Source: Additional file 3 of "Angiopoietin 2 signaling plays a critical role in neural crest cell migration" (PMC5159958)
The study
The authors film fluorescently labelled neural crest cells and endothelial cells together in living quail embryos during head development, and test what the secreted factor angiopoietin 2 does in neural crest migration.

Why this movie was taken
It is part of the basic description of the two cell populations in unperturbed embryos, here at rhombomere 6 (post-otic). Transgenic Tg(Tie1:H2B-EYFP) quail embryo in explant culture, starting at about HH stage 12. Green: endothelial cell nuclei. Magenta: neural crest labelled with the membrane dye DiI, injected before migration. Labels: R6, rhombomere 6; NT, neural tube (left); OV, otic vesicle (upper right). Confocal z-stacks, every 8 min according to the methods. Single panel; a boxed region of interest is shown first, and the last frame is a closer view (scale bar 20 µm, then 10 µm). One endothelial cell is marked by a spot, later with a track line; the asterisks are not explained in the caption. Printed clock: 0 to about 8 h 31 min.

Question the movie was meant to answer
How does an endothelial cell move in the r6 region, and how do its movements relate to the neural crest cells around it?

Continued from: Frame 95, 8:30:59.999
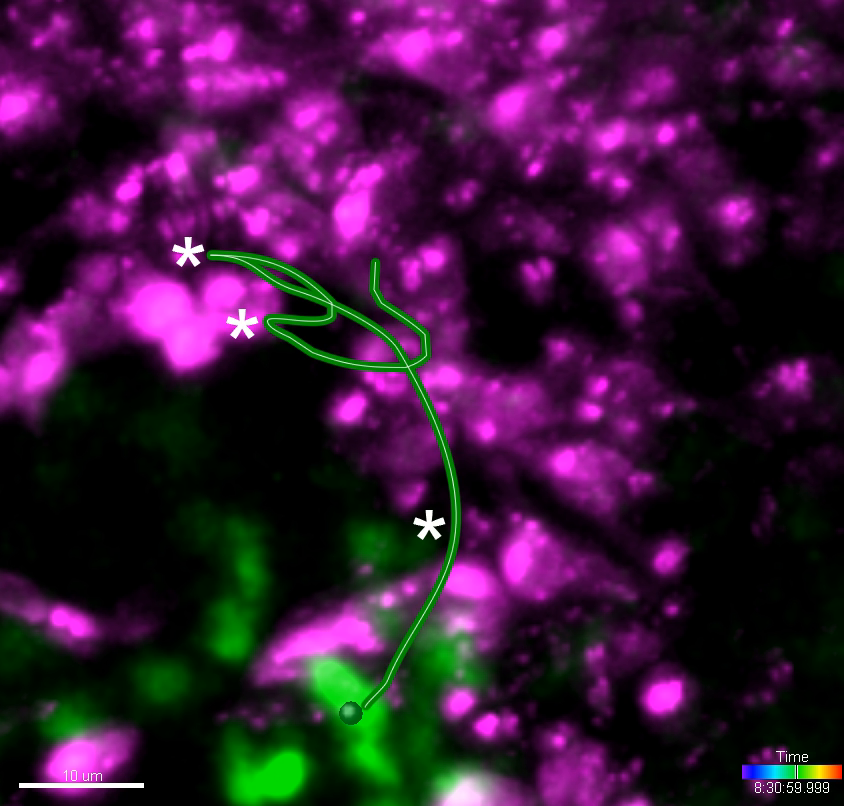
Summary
Post-otic neural crest cells spread outward from the neural tube through mesenchyme that also contains Tie1-reporter endothelial cells. The crest cells continually extend, withdraw and reconnect processes, and at least two near the endothelial cell's path probably divide, rounding up and then splitting into two lobes (3:14–3:20 and 7:57–8:08). DiI-labelled cells and small bright bodies cover about 2% of the lateral half of the closer view at 0:19 and about a third of it by 8:25, mostly after 6:00, though brightness and depth changes may contribute.

The marked endothelial cell migrates in bursts. Until about 2:29 its nucleus mainly changes shape and orientation, apart from one step of roughly 4 µm by 0:53. It moves 8 to 9 µm toward the neural tube by 3:26, turns back by 3:48, makes a second medial move by 4:33, and reverses again by 5:47. It then runs outward and caudally at about 0.6 µm/min until 6:04, and caudally at roughly 1 µm/min from 6:21 to 6:32. After slowing, it continues caudally, turns medially while much of the crest shifts outward, and meets another endothelial nucleus at 8:14, probably joining a cord. Its own front is unlabelled, so polarity changes are inferred from the nucleus.

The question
The movie answers this partly. It shows clearly that this endothelial cell moves through the crest, reverses twice and then travels mainly caudally, ending about 36 µm from its start. The intervals ending at 3:26, 3:48, 5:47, 6:21 and 7:00, and the track at 8:31, show this best. Neighbouring crest cells do not keep pace or share its direction, so it neither leads nor follows them consistently. Two asterisks mark the medial reversals near crest cells, and a third lies close to where it slowed beside caudal crest, which fits contact-related turning or slowing. However, projected overlap does not prove contact, and turning on its own or along matrix could look similar. One cell cannot establish a rule or reveal angiopoietin 2's role.

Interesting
1. The endothelial nucleus often elongates or reorients around bursts and turns (2:52–3:26, 5:13–5:47). It may be pulled through tight gaps as the cell repolarises; during the first of these it slides past a crest cell that is probably dividing. I am confident of the shape changes, less of the cause. Membrane and actin reporters, with myosin inhibition, could test it.

2. Weakly labelled crest extends across the path the endothelial cell vacated (6:43–6:54). Endothelial cells might open or modify matrix that crest then uses, or crest may simply fill space. Confidence is low. Imaging matrix at high axial resolution, tracking many cell pairs and ablating single endothelial cells would help.

3. A caudal band of Tie1-reporter nuclei persists as an oblique segment (5:13–6:21), and the marked cell later meets other endothelial cells. This could be cord assembly within the crest stream. Confidence is moderate, because depth changes and overlapping nuclei complicate it. Endothelial membrane labelling, junction staining and later lumen imaging could confirm it; crest ablation would test whether crest shapes the cord.

